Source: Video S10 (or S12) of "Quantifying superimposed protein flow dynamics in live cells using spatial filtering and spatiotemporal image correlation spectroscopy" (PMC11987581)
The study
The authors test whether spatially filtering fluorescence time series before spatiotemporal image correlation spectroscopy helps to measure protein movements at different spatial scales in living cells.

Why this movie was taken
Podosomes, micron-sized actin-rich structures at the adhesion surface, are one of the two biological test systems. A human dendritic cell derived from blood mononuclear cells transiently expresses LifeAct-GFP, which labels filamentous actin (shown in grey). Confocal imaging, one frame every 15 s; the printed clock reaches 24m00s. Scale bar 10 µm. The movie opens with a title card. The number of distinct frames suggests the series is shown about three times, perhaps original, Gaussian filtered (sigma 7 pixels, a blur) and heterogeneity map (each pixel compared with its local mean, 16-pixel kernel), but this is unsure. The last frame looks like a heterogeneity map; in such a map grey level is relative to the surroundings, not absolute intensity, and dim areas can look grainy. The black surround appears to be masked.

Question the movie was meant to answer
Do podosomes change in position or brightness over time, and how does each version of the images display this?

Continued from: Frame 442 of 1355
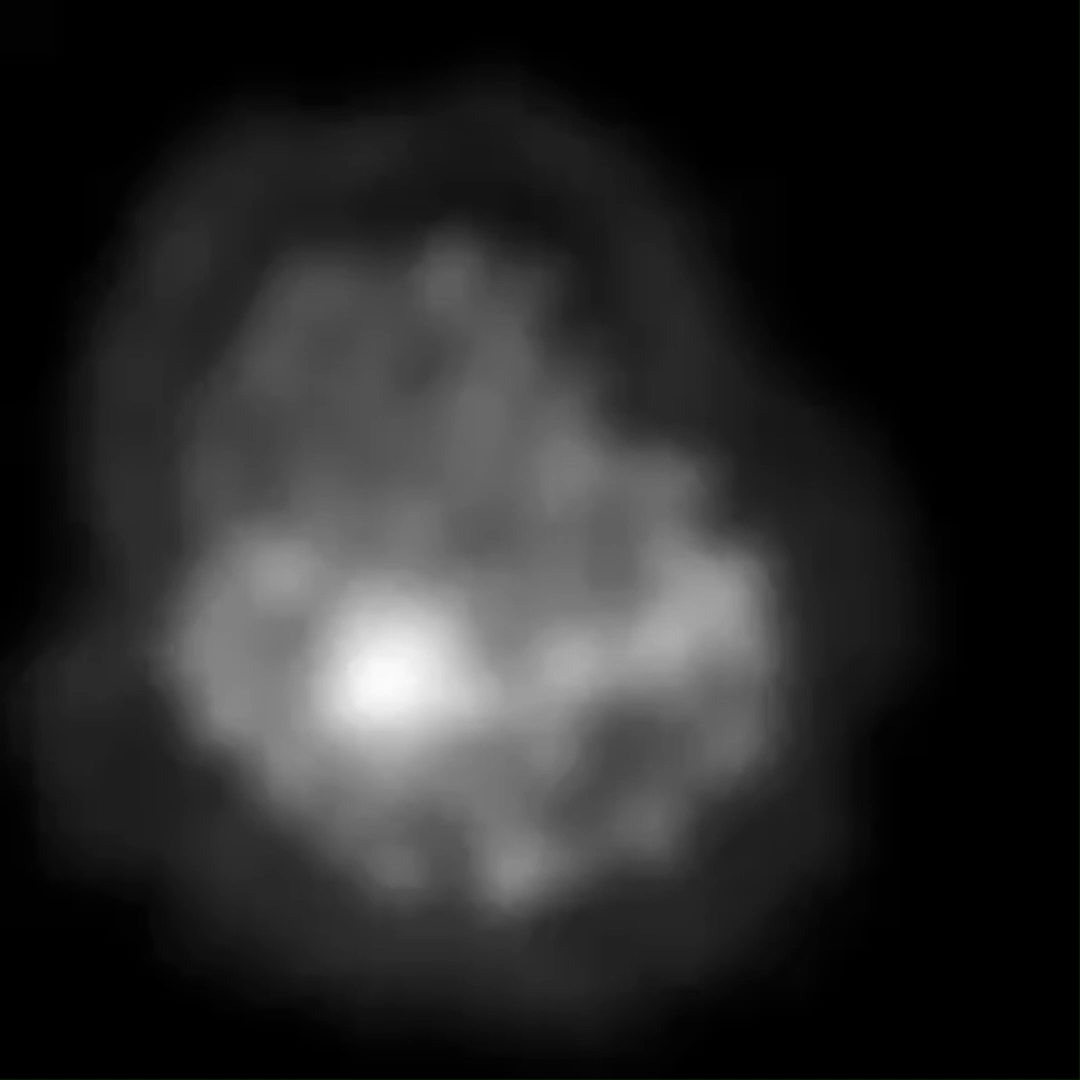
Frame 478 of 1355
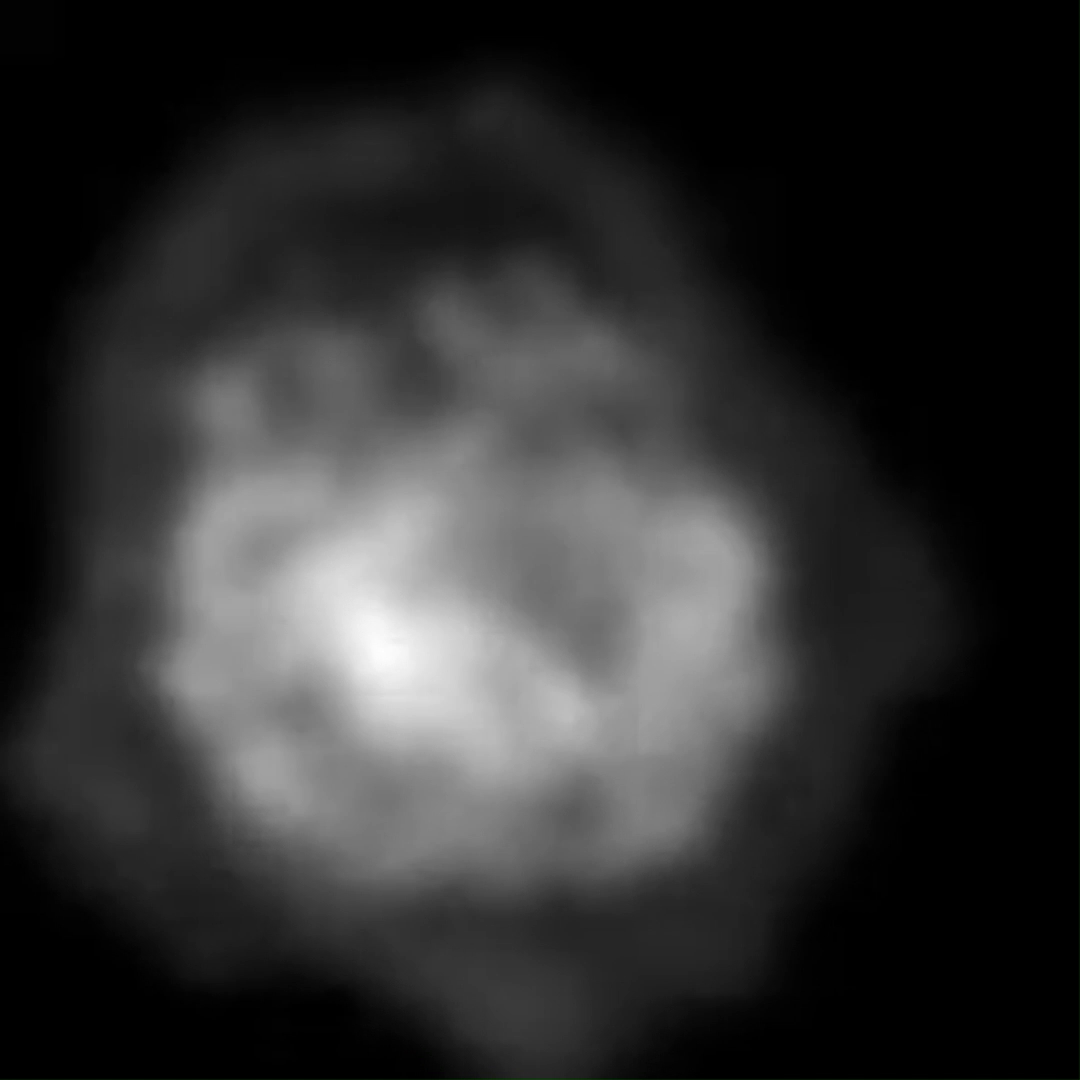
The dendritic cell redistributes filamentous actin within its podosome field without carrying the main concentration across it. The off-centre LifeAct-GFP peak stays nearly in place but changes from a compact mound to an oblique bar, then spreads as a second arm extends toward the upper flank. Changing core packing or cortical actin could reshape it this way, as could thicker cytoplasm or altered focus.

Around it, the band linking the peak to the opposite flank breaks up early, while the sparse pocket inside the lower border and the indented shoulder later fill. Meanwhile the upper flank thins into separate patches, matching the topmost cores lost in the first minute of the unfiltered series rather than the deeper thinning that came later there. Local assembly and disassembly are thus probably out of balance in different regions, although core movement may contribute. The surrounding lamella pushes out below.

The field looks brighter relative to the peak, but each filtered image is stretched to the same maximum while the unfiltered signal changes little after the first images, so this is a flatter distribution rather than more actin. No clock shows the rate.

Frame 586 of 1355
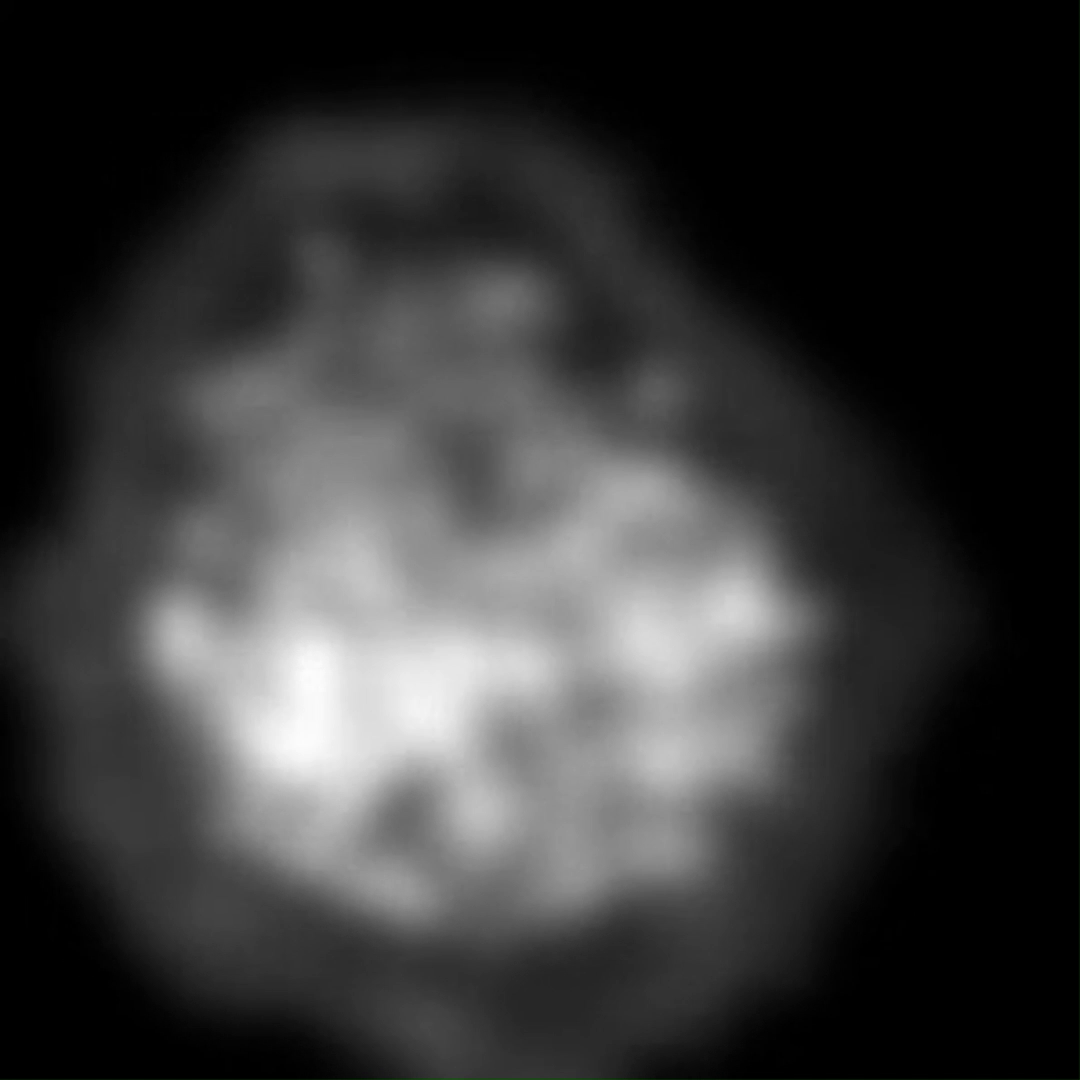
The podosome field loses filamentous actin in one region and regains it minutes later. The upper flank fills in, is then reduced to a narrow, ragged tongue, and partly refills by the end. Because the replay follows the unfiltered images one for one, this runs from about 2 to 8 minutes on that clock, and the thinning is the loss seen on both upper shoulders from about 4:00 to 6:40.

An actin-rich arc also strengthens along the lower border with a sparser strip just inside, then breaks up. A pocket beside the main peak opens and fills again. Neighbouring podosomes probably assemble and dissolve partly in step, perhaps through their contractile links, although cores shifting sideways could contribute.

The off-centre peak splits, fuses and elongates in place, then from about 7:10 narrows to a compact focus toward the nearer flank, where the unfiltered images show a few unusually bright cores. When that focus fades, at the very end, the maximum spreads into a two-lobed band. The opposite flank becomes comparatively richer, so actin is shared more evenly, although the sudden brightening of the rest of the field is mostly a change of display range.

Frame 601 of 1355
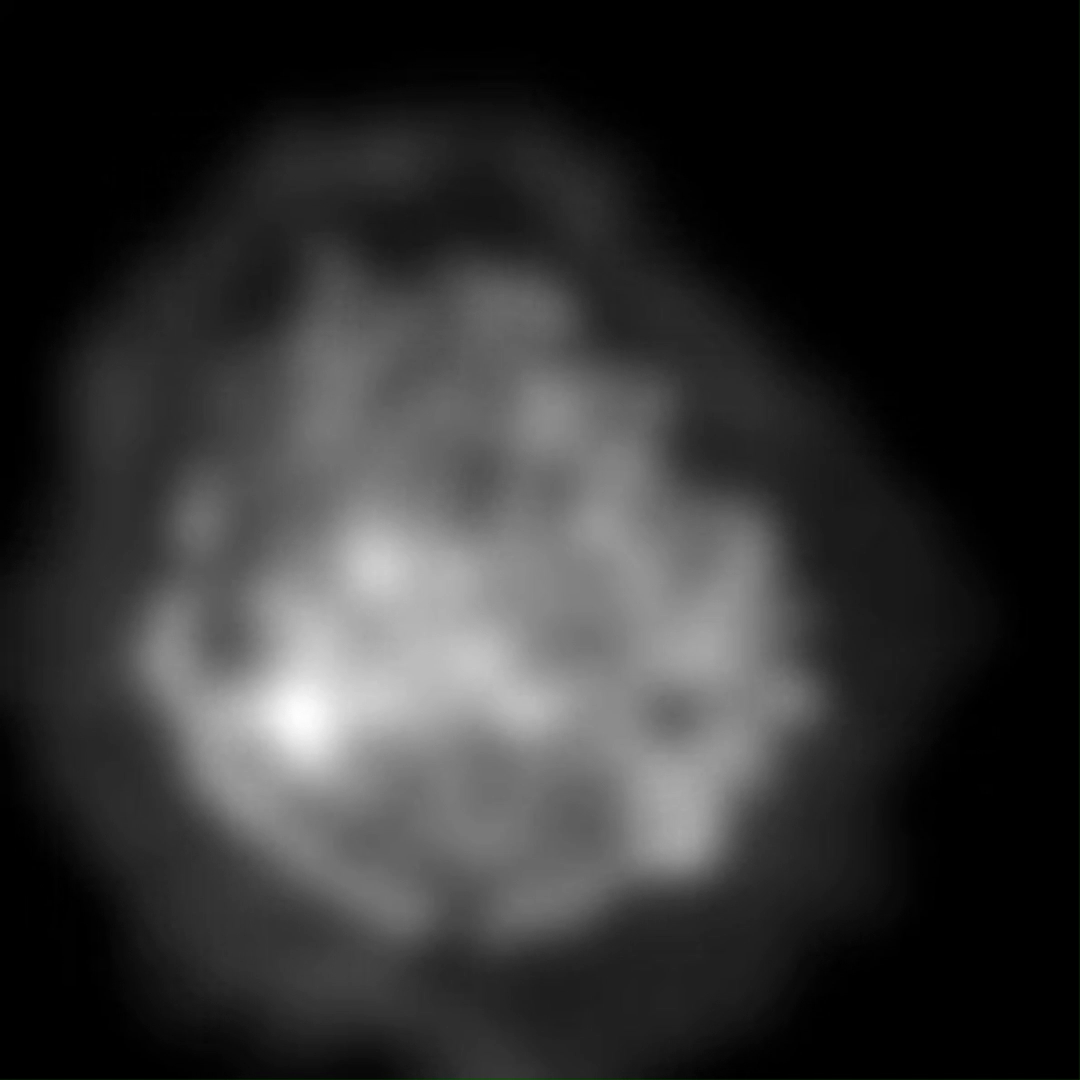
The podosome field concentrates its filamentous actin into a smaller area over about a minute, if the replay keeps pace (roughly 8 to 9 minutes). The two-lobed band does not travel: its central lobe briefly becomes the stronger, then fades, while the lobe nearer the flank shrinks to a compact focus within its former area. That focus is small enough that a few actin-rich cores, or even one, could produce it, with the surrounding haze thinning. The rest of the field dims relative to it, which rescaling to a bright peak could exaggerate.

The cluster's lower interior also loses actin while a thin arc persists along its border, leaving the rim-and-sparse-ground pattern seen in the unfiltered series at 9:20. The earlier break-up of this arc was therefore temporary. A pocket opens between the focus and the nearby rim, and one upper shoulder fades as the other fills. Interior cores are probably dissolving faster than they are replaced, although cores drawn toward the rim could contribute.

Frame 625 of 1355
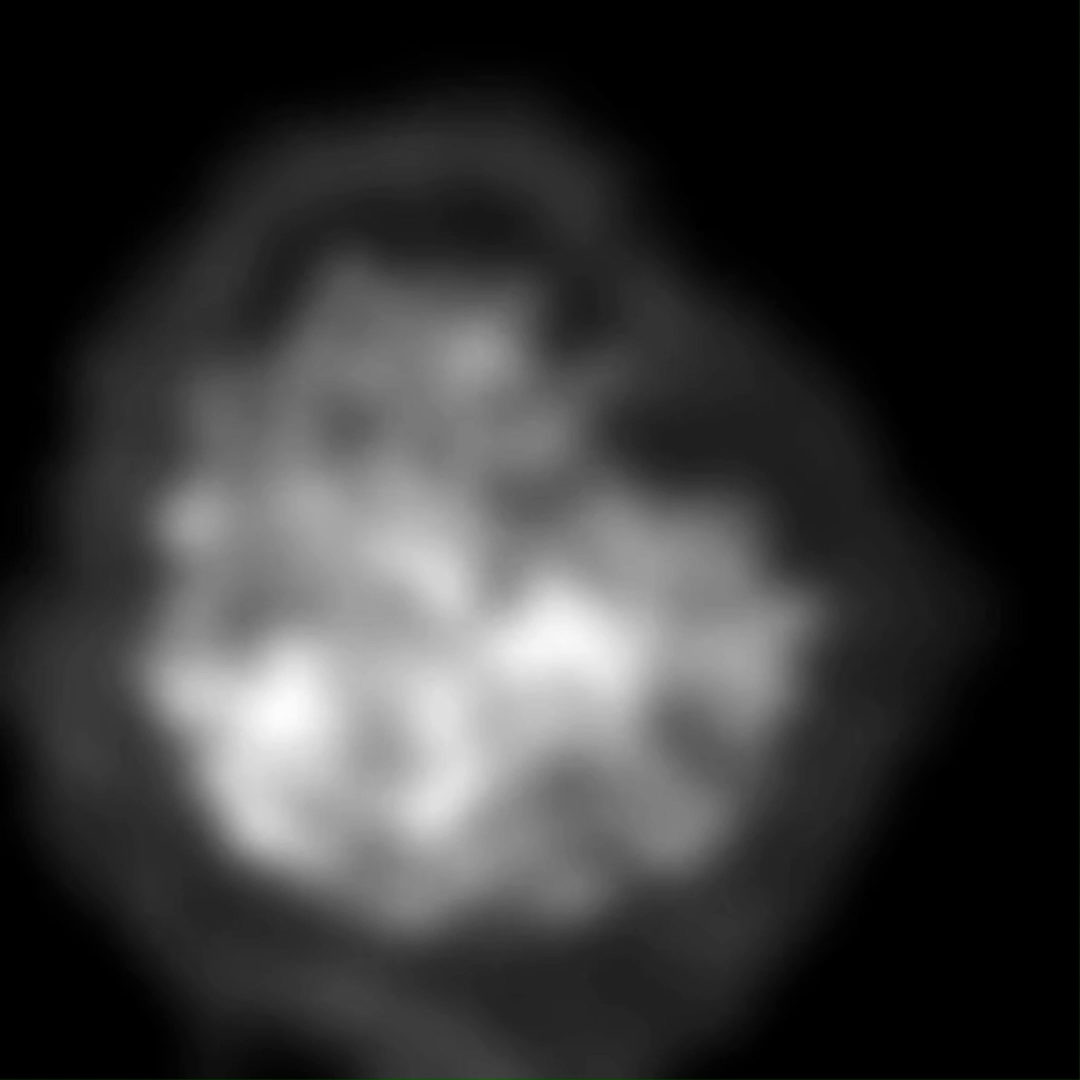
The podosome field reverses its concentration into one focus, building a second actin-rich centre toward the opposite flank while it refills the sparse lower interior. If the replay keeps pace, this takes just over a minute. The first focus stays near its flank, lengthening along the border before shortening again. The central LifeAct-GFP maximum shifts slightly early, then strengthens nearly in place until it rivals that focus. Local core assembly or tighter packing therefore probably explains the gain better than long-range transport, although overlying cytoplasm or focus could contribute.

Below, the rim arc loses its distinctness as an actin-rich arm forms just inside it, fitting the repopulation seen unfiltered between 9:20 and 11:40. New cores assembling there could do this, as could rim cores moving inward.

At the upper shoulder on the opposite side, a deep notch opens in the later half, while the shoulder above the first focus fills. Podosome loss and gain are thus regional, with no sign of cluster-wide disassembly.

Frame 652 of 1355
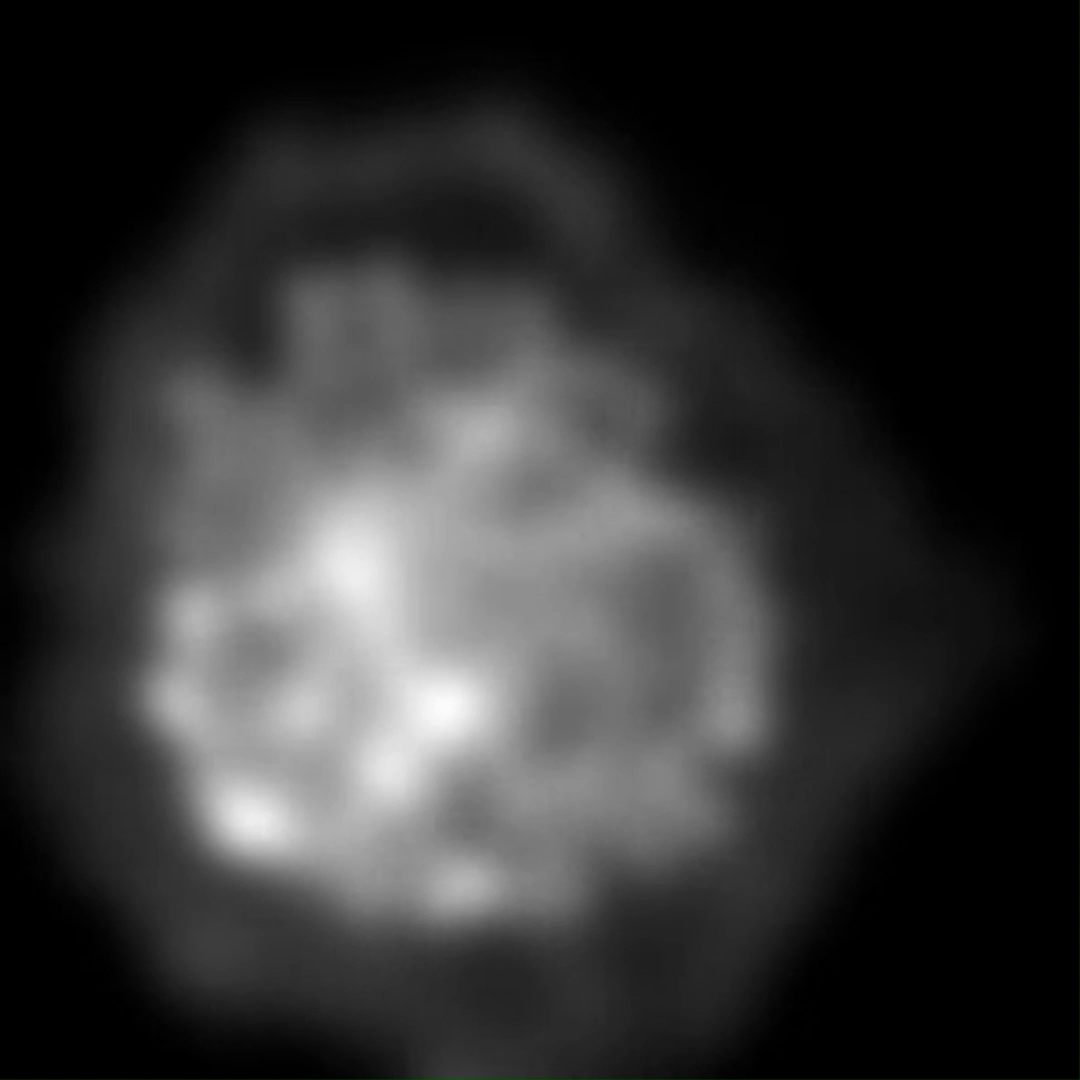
The podosome field breaks up the paired concentration it had just built and regroups its filamentous actin around other centres, in about a minute and a half if the replay keeps pace. The flank focus spreads into a ring around an actin-poor pocket, then a bar forms along the ring's inner side while the opposite centre weakens. This bar soon gives way to three more lasting foci: one above, one central and one at the lower rim. Gains at separate sites look more like local, partly synchronised core growth and loss than transport. In other human dendritic cells, neighbouring podosomes fluctuate together and distant ones do not (PMC5062568), and a model attributes this to actin monomers diffusing between them, with myosin driving each podosome's own cycle (PMC10202956). Core movement or focus could contribute here.

Beside the upper focus, a pocket enlarges and then refills, so core loss there is brief. The opposite half thins inside but keeps an arc along its border, which draws in by nearly 2 µm before partly recovering, as in the unfiltered series. The notched shoulder above it partly refills, so that loss was temporary too.

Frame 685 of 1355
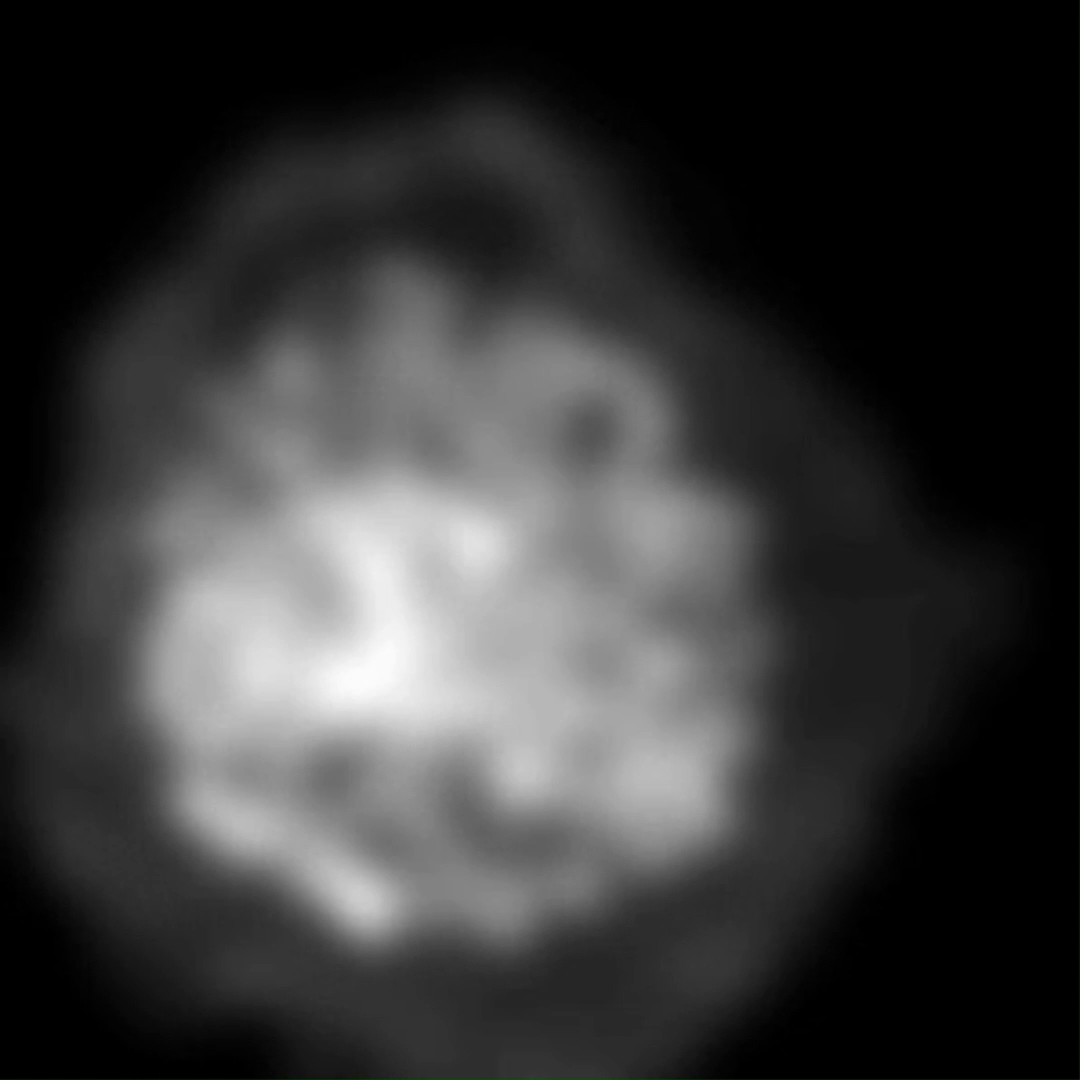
The podosome field gathers its filamentous actin back toward the middle of its off-centre zone and evens out the rest, over nearly two minutes (about 11:40 to 13:30, if the replay keeps pace). The lower-rim focus goes first, matching the bright rim patch lost by 12:50 in the unfiltered series, so those actin-rich cores probably disassemble. The upper and central foci then alternate: the centre strengthens and grows an arm, the upper site regains the lead, and both finally join in a bent band. LifeAct-GFP maxima that wax and wane near the same places suggest fluctuating assembly in groups of podosomes, although small core shifts could contribute.

The flank pocket refills as a curved gap widens inside the lower border, where an actin-rich strip re-forms along the adjacent rim. The opposite half regains actin inside its border arc. Its upper shoulder recovers but ends around a new pocket, while the upper flank frays into narrow tongues, probably through local core loss. The cluster's overall extent changes little, so these gains and losses remain regional.

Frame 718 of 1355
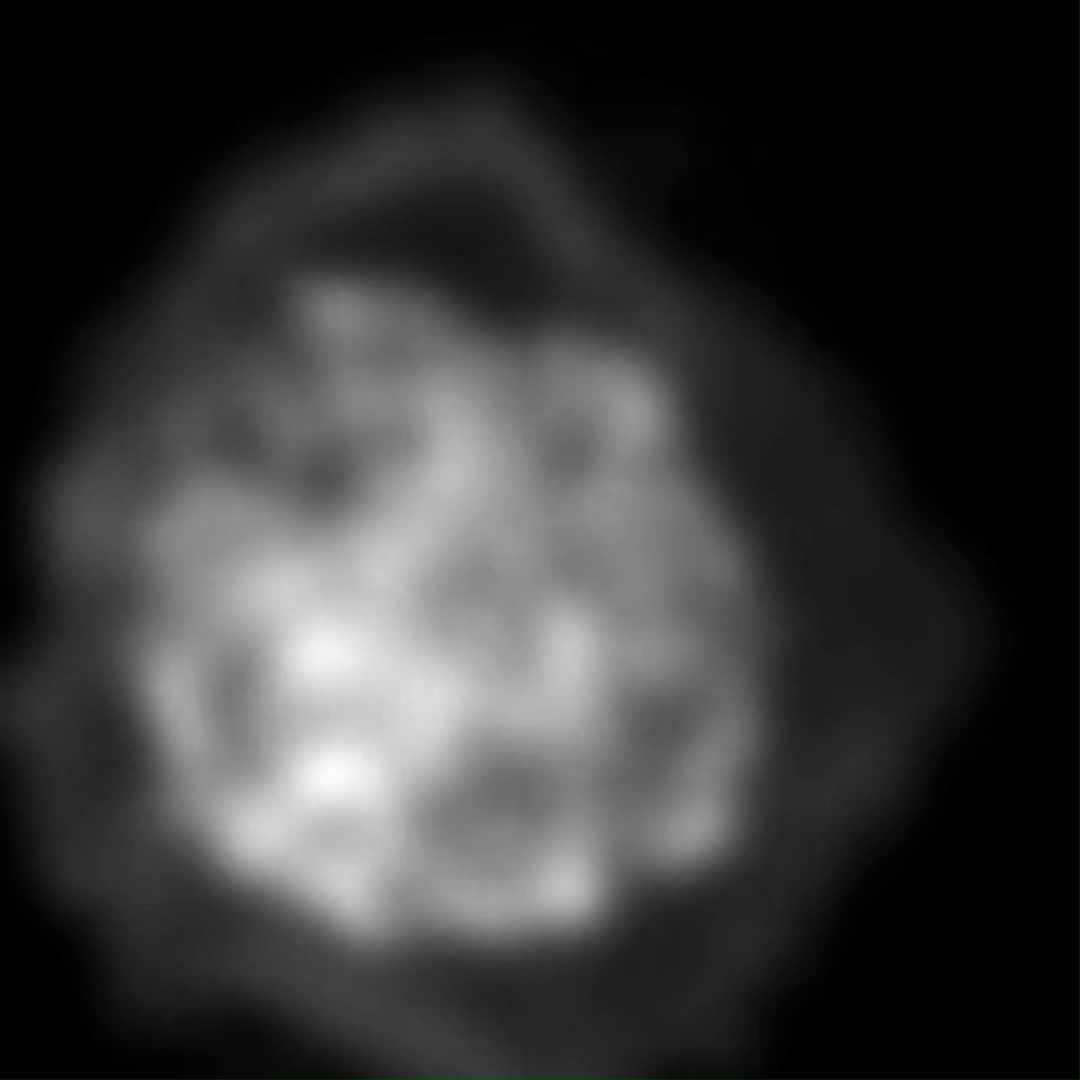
The podosome field splits its central actin concentration and rebuilds part of it nearer the lower rim, over under two minutes (to roughly 15:20, if the replay keeps pace). The bent band first broadens toward both flanks as its upper foci fade, then separates into two patches. The stronger patch drifts slightly toward the nearer flank before ending as two stacked LifeAct-GFP maxima. The lower maximum bridges the curved gap, joining the rim strip and leaving a rounded actin-poor pocket beside it. The short drift could reflect cores being pulled together through contractile links, but unequal assembly and loss on either side would look the same.

The upper flank first recovers a fuller, rounder contour, so its earlier fraying was temporary. Pockets then open within it and a notch cuts its border, matching the core-poor notch seen unfiltered at 16:20. New pockets inside both lateral borders leave thin arcs along the rim, again suggesting that interior cores dissolve while border cores persist, unless focus changed.

